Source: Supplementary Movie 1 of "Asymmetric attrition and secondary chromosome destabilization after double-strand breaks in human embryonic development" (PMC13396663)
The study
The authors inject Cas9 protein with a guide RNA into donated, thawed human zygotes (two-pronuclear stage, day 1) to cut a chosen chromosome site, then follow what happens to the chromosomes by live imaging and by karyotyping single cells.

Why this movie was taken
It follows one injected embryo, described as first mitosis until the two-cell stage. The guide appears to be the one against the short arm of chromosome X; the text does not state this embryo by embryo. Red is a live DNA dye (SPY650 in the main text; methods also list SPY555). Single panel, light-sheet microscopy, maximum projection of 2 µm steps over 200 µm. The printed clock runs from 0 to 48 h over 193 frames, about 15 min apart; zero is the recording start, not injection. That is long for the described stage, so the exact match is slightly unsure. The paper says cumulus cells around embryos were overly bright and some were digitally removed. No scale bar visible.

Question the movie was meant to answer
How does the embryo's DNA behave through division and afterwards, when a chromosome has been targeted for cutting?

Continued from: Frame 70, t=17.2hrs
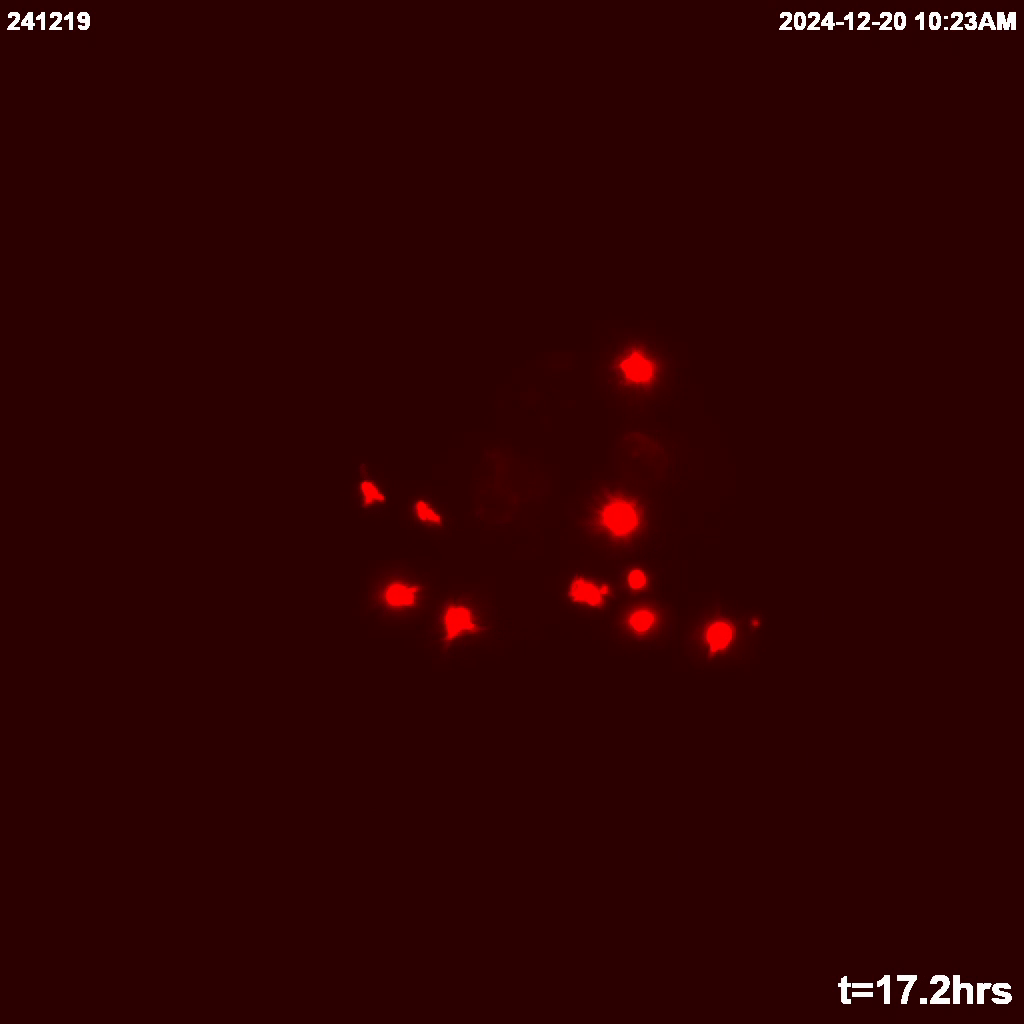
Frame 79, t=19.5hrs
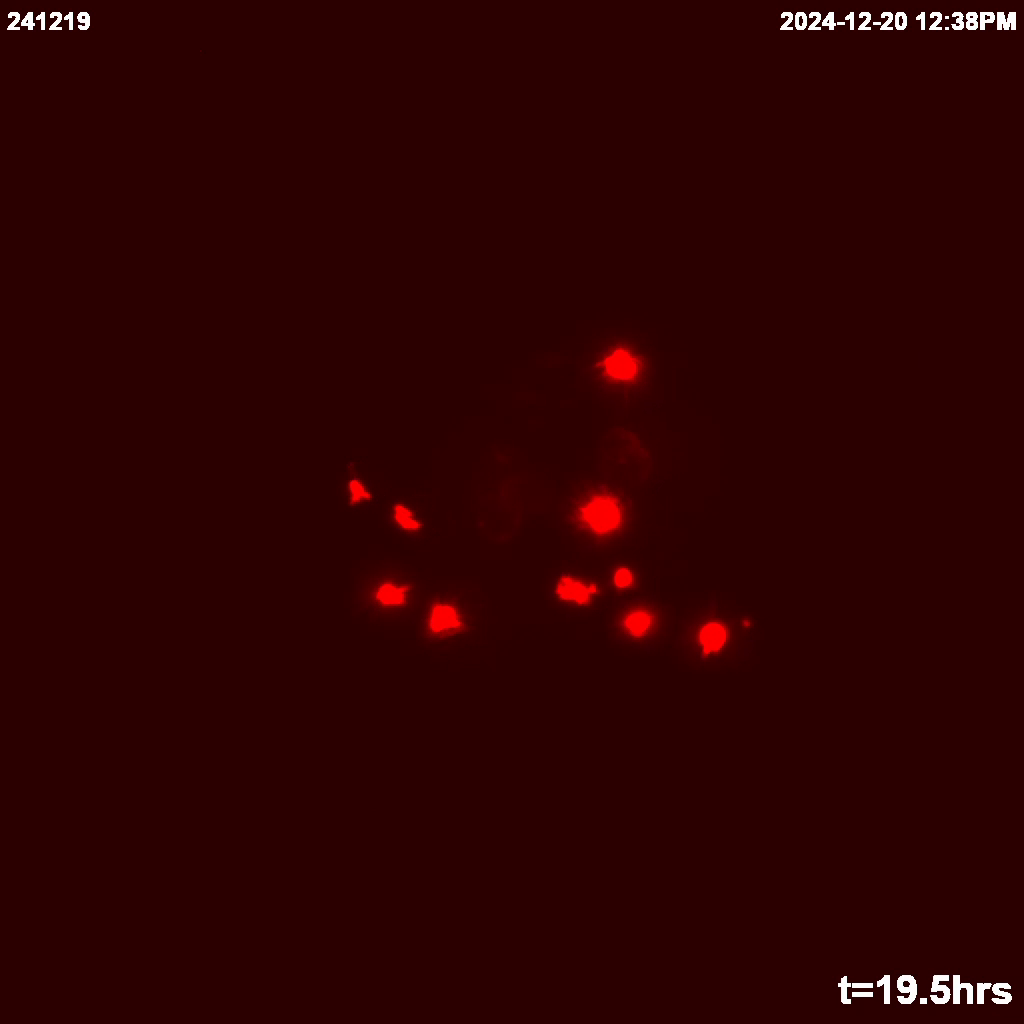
The two-cell-stage embryo stays in interphase. About ten hours after anaphase, none of its nuclei condenses and no plate forms, so they are probably still in S phase or G2, which the dye cannot separate. The nucleus of the single-bodied daughter goes from a patchy crescent to a larger, more rounded outline with a curved internal line. An unfolding nucleus, or a changed view of an indented one, would fit. Two overlapping nuclei could also produce that inner line, so whether this daughter is binucleate too stays open.

In the other daughter, one nucleus is a rimmed oval and its partner a dim round body beside it, probably deeper. The small DNA body now stands clear of both, from about 17.8 h, which favours a micronucleus over a lobe of the nucleus. Such a body forms when a lagging chromosome or a fragment builds its own envelope. Cas9-cut acentric fragments do this in mouse embryos (PMC8494802), and unedited human zygotes also do it spontaneously (PMC9643329), so its origin is open.

Most cumulus nuclei drift together, fastest after 19.0 h, and the single-bodied nucleus goes with them. The pair and its small companion do not share that sideways drift, which fits a slow roll with the nuclei at different depths, or movement inside their cell.

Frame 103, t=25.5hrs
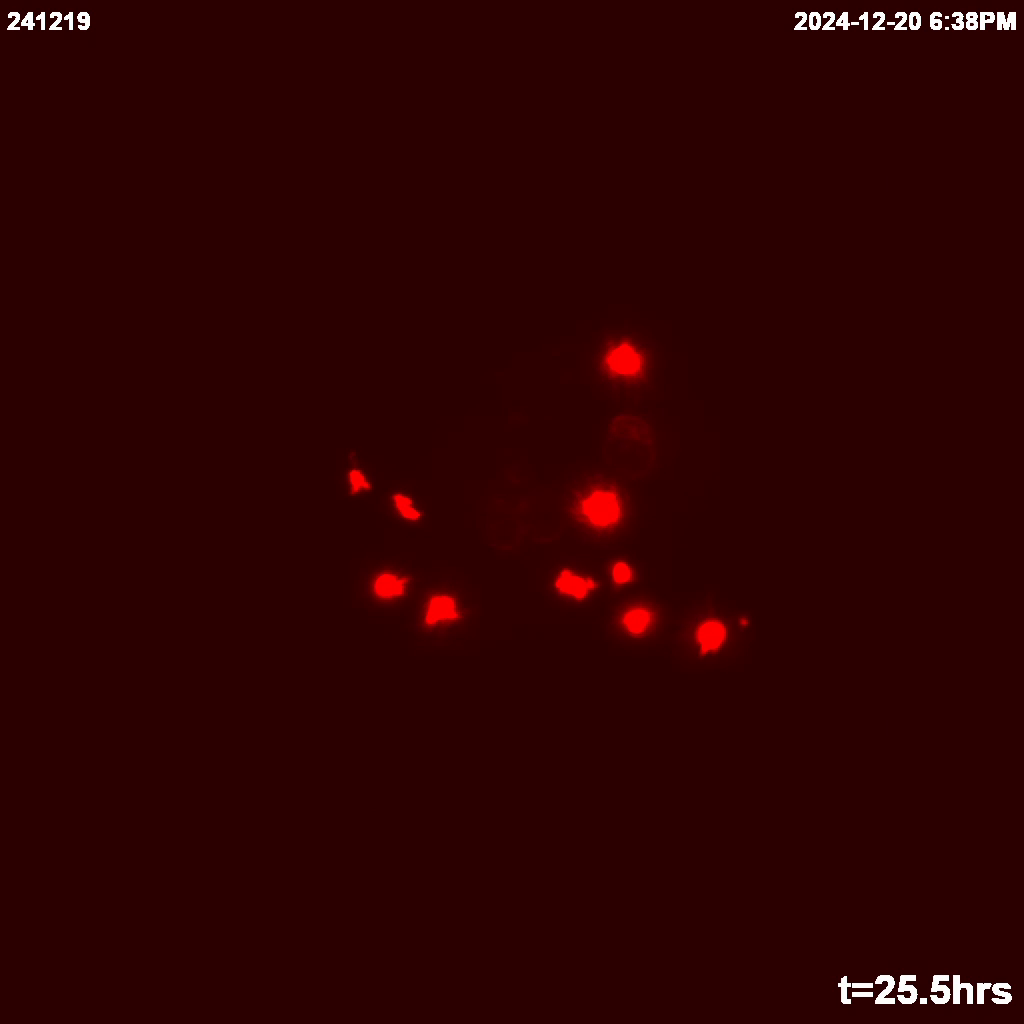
The two-cell-stage embryo remains in interphase. Neither daughter condenses its chromatin or forms a plate, almost 16 h after anaphase onset. In the study's own control embryo, both two-cell daughters have entered mitosis 11 to 12 h after the first anaphase, so this cycle is slow. Unrepaired Cas9 breaks or abnormal nuclei could be delaying mitosis, but thawing, imaging light or poor embryo quality could do the same, and the dye cannot choose between them.

The single-bodied nucleus keeps its rim and inner line, then by 25.5 h shows a brighter cap over a round, faint-rimmed body. Two overlapping nuclei now fit better, though a folded nucleus remains possible. In the other daughter, the partner's curved rim comes into view from about 23 h, and by 25.5 h two outlines sit side by side in place of the single oval. This supports persistent double nuclei reoriented in the cell, rather than DNA loss.

The micronucleus candidate persists throughout and travels with this pair, shifting by more than its own width from 19.5 to 24 h, while the cumulus nuclei only wobble slightly. It therefore probably belongs to the same cell, which argues against polar-body or cumulus DNA lying over it. It shows no change in brightness that would reveal whether it replicates.

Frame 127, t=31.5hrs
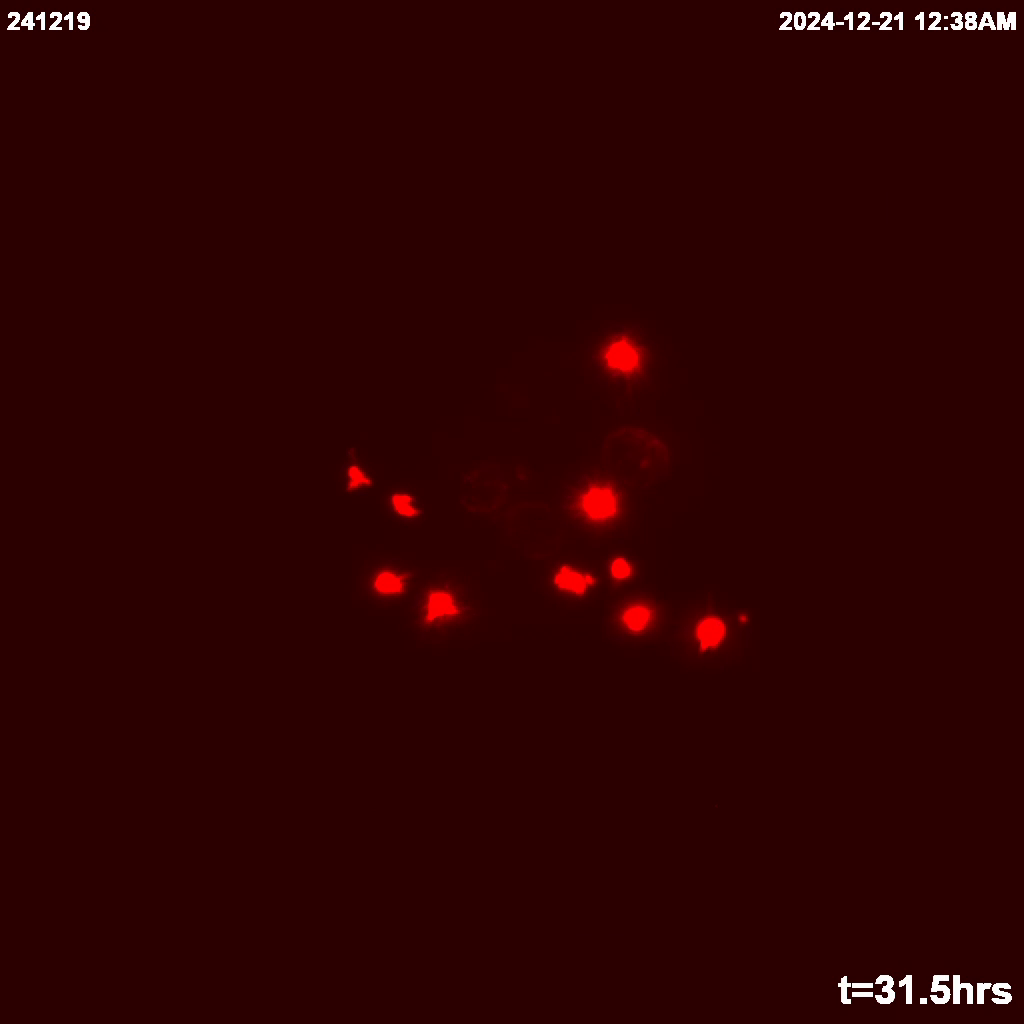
The two-cell-stage embryo is probably arrested in interphase. Almost 22 h after anaphase, nearly twice the interval in the control embryo, neither daughter has formed a plate or separated new chromosome sets. Unrepaired Cas9 breaks could contribute through a DNA-damage checkpoint, but poor embryo health would look the same.

In the binucleate daughter, the two rims gradually move into a diagonal arrangement and become distinct by about 28 h, while the cumulus nuclei barely shift. This strengthens the case for two real nuclei moving or turning within the cell. The other daughter's nucleus changes from a cap over a round body into one broad outline, favouring a folded nucleus over the two overlapping nuclei I preferred at 25.5 h. Its bright internal spot, clear from 30.5 h, may be compact chromatin beside a nucleolus.

The micronucleus candidate stays beside the upper nucleus of the pair, separated from it by a dark gap, and its contrast roughly doubles between about 28 and 31.5 h. Compaction of its chromatin would do this, as would a move to shallower depth or some DNA replication. It remains the best candidate for missegregated DNA in this embryo, perhaps the anaphase speck, but nothing in the movie identifies it as X.

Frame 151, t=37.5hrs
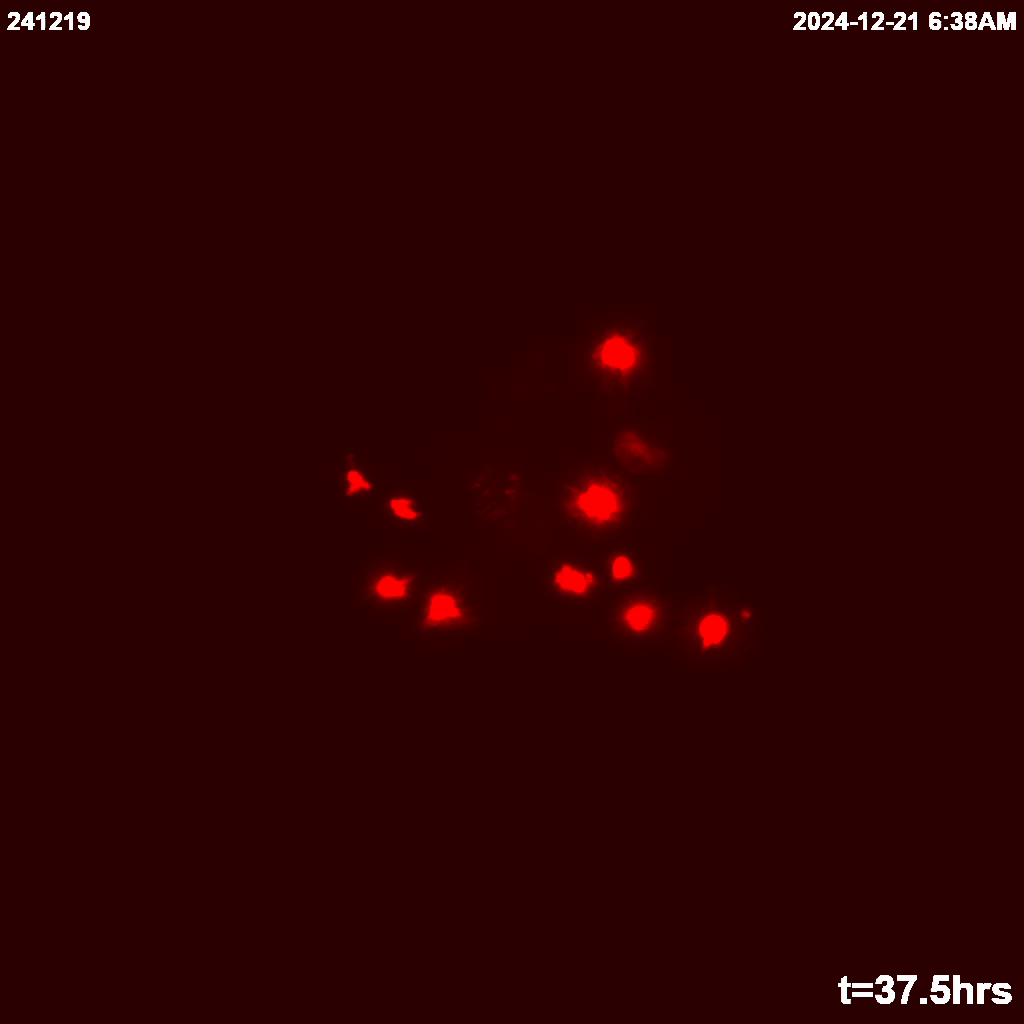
The single-bodied daughter's chromatin collapses abruptly, about 27 h after the first anaphase. Its nucleus becomes mottled after about 34.5 h but still has a rounded outline with a brighter cap at 37.0 h. Within the next 15 to 30 min it shrinks to little more than half its earlier area and roughly doubles in brightness. A second mitotic entry is possible, which would make severely delayed a better word than arrested. However, the mass is smooth, without the separate rod-like chromosomes seen when the zygote entered its first mitosis, so sudden folding or collapse of a failing nucleus fits at least as well. The nearly stationary cumulus nuclei make rolling an unlikely cause.

In the binucleate daughter, the micronucleus candidate brightens by 35 h, draws up against the upper nucleus and widens at 36.0 h. By 36.5 h two compact dots of almost equal brightness stand in its place, and together they match the single body, so it most likely split in two. Sister copies of one replicated fragment coming apart would do this, and the study reports that a single acentric focus can separate into two foci in the interphase after division. Two pieces of one small chromosome would look similar, and neither dot can be assigned to X. The upper nucleus is mottled with a few bright patches, while its partner is only a dim outline.

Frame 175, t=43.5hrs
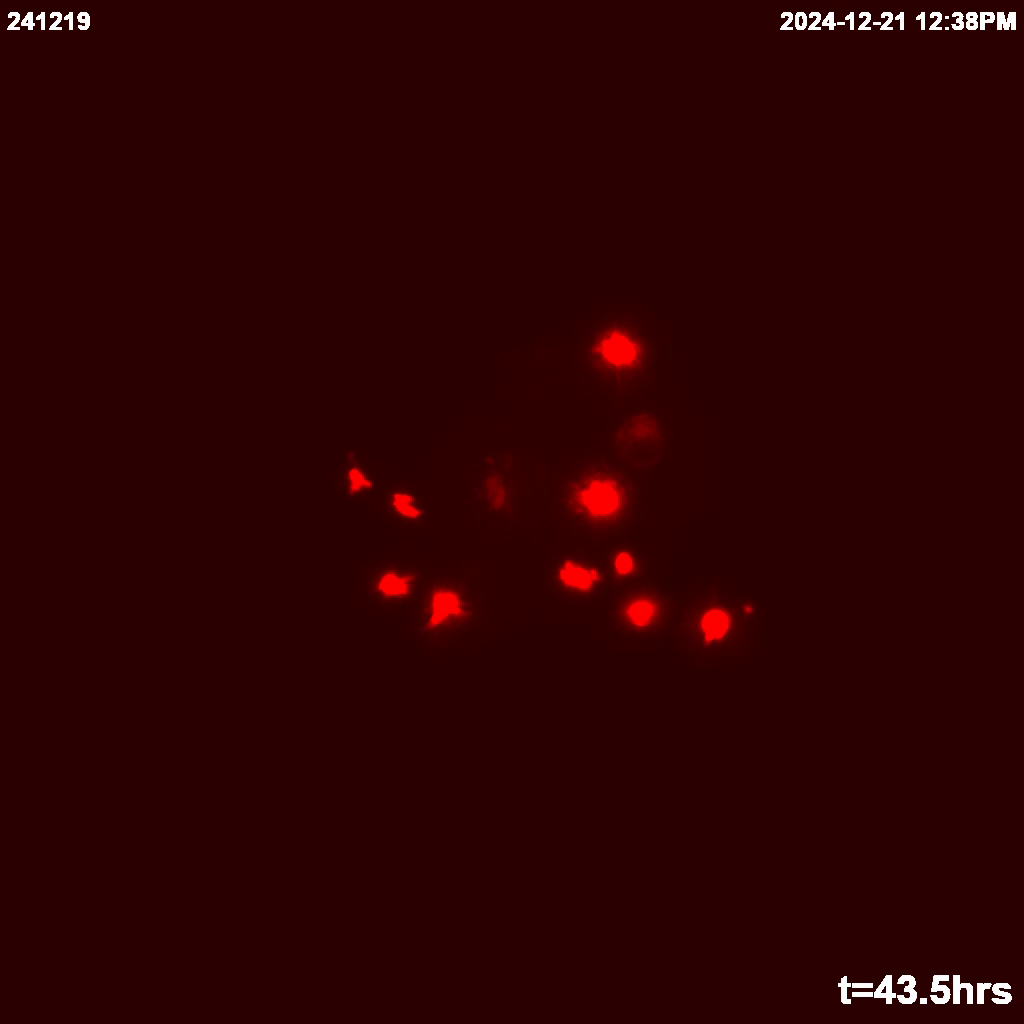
The single-bodied daughter has failed to divide: its smooth chromatin mass persists for about five hours without a clear plate or separating sets, then loosens after 42.5 h, and by 43.5 h a round, faint-rimmed body with a brighter cap is back. Mitotic slippage, in which a cell exits mitosis without segregating its chromosomes and rebuilds one nucleus, would fit. However, the same rim and cap preceded the collapse, so an interphase nucleus that folded and reopened is the simpler reading.

In the binucleate daughter, the upper nucleus's chromatin breaks into short strands by about 39.8 h, gathers from 40.5 h and by 41.0 to 43.5 h forms a small, bright, elongated mass. A poorly formed plate seen edge-on would fit. Its partner nucleus stays a dim, rounded body beside it. In a shared cytoplasm both should condense together, as the unequal nuclei of one two-cell daughter do in the study's control embryo, so collapse of a single nucleus, or a partner too damaged or deep to show condensation, must be considered.

The two compact dots stay outside that mass until about 43 h and are never drawn into line with it. DNA without a centromere would behave this way, although detached chromosomes or dying chromatin would too. They then dim and lose their sharpness. The cumulus nuclei barely move, so rolling is unlikely to explain these changes.

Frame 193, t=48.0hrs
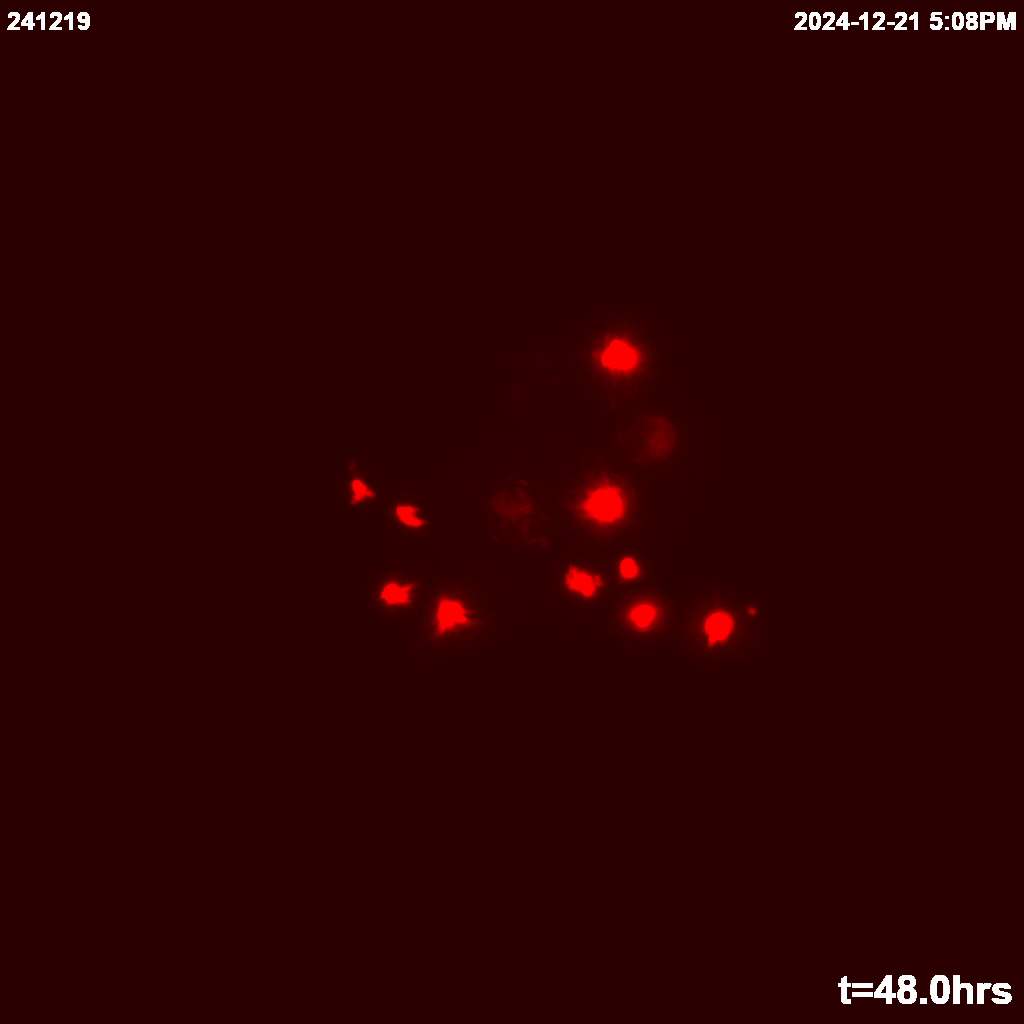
The embryo ends the recording without a completed second division, about 38 h after first anaphase. In the binucleate daughter, the elongated chromatin mass frays from about 45.0 h, loosens from about 46.0 h and by 47.2 h has spread into a wider, dim, mottled patch with separate bits at its edge. The two dots have given way to a short streak above it. No two sets of similar size move apart, so a normal anaphase is unlikely. The partner nucleus keeps a faint, rounded outline beside the mass until about 47.0 h, so the two nuclei were never clearly in mitosis together. Failed mitosis followed by decondensation into an irregular or multi-lobed nucleus would fit, as would chromatin breaking down in a dying cell; the edge-on plate suggested at 43.5 h is therefore less secure.

The single-bodied daughter's nucleus keeps a faint rounded outline in several frames while its brighter cap shifts; it looks compact at 47.0 h and broad again by 48.0 h. Such reversible change favours a nucleus that folds or turns in interphase, further weakening a mitotic reading of the collapse at 37.2 h.

The cumulus nuclei barely move. Cas9 breaks may have contributed to this failure, but general poor health could too, and the cut X remains untraceable.

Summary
In a human zygote, egg and sperm genomes occupy separate pronuclei until mitosis joins them on a spindle and shares copies between two cells. A Cas9-cut arm lacking a centromere cannot be pulled reliably. Here the faint zygotic chromatin lay among bright bodies, mostly probable cumulus nuclei. From about 5 to 6 h it moved inward, probably within the cytoplasm, and resolved into two pronuclei. They condensed by 7.2 h, joined by 7.5 to 7.8 h, and their chromosomes separated between 9.5 and 9.8 h, a normal duration, while one speck stayed off the plate. By 10.5 h the daughter sets were decondensing, and by 12.0 h nuclei had re-formed in a probable two-cell embryo, although cell boundaries were never resolved. One daughter apparently held two nuclei and, visible from about 16 h, a small extra body; the other held one, possibly folded. Interphase was unusually long. At about 36.2 h the small body became two dots. From 37.2 h chromatin compacted in one daughter and from about 40.5 h in one nucleus of the other, then spread again without segregating. No second division was completed by 48 h.

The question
The movie answers this partly. Embryonic DNA condenses, gathers and separates into two main sets without a visible bridge (7.2 to 10.2 h). A tiny speck just outside the plate from 8.8 h moves outward ahead of one set (9.5 to 10.0 h), as an acentric fragment could. The small body beside the nuclei of the daughter on that side (about 16 to 36 h) behaves like a micronucleus, and splits into two equal dots that keep apart from the later chromatin mass (36.5 to about 43 h). That sequence matches the study's account of an acentric fragment whose sister copies separate in the next interphase. Still, the speck was lost for about six hours before the body appeared, and the dye cannot name X. Lagging chromosomes and micronuclei also occur in unedited human zygotes (PMC9643329), and about 80% of unedited two-cell embryos were multinucleate in one series (PMC11199590). The study's control embryo likewise formed several nuclei in one daughter, yet divided on to eight cells, with both daughters in mitosis 11 to 12 h after first anaphase. One embryo cannot show that Cas9 caused the failure here.

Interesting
First, one small body becomes two dots of half its brightness without a division of the cell. I am confident of the splitting, moderately confident that it is one replicated fragment, and not of its identity. A live tag or fluorescent probe on the X short arm, on both sides of the cut, would test this.

Second, one nucleus of the binucleate daughter compacts while its partner stays diffuse, whereas the control's unequal nuclei condense together. This suggests local collapse or a damaged partner more than normal mitosis; confidence is moderate because the partner may lie deep. Phospho-histone H3 staining, a lamin marker and a viability dye could separate these, with non-cutting Cas9 controls testing whether the cut matters.

Third, the other daughter's nucleus collapses within about 15 to 30 min, stays smooth for five hours and then reopens. Folding fits better than mitotic slippage, with modest confidence. A live cyclin B reporter and a nuclear-envelope marker would decide.

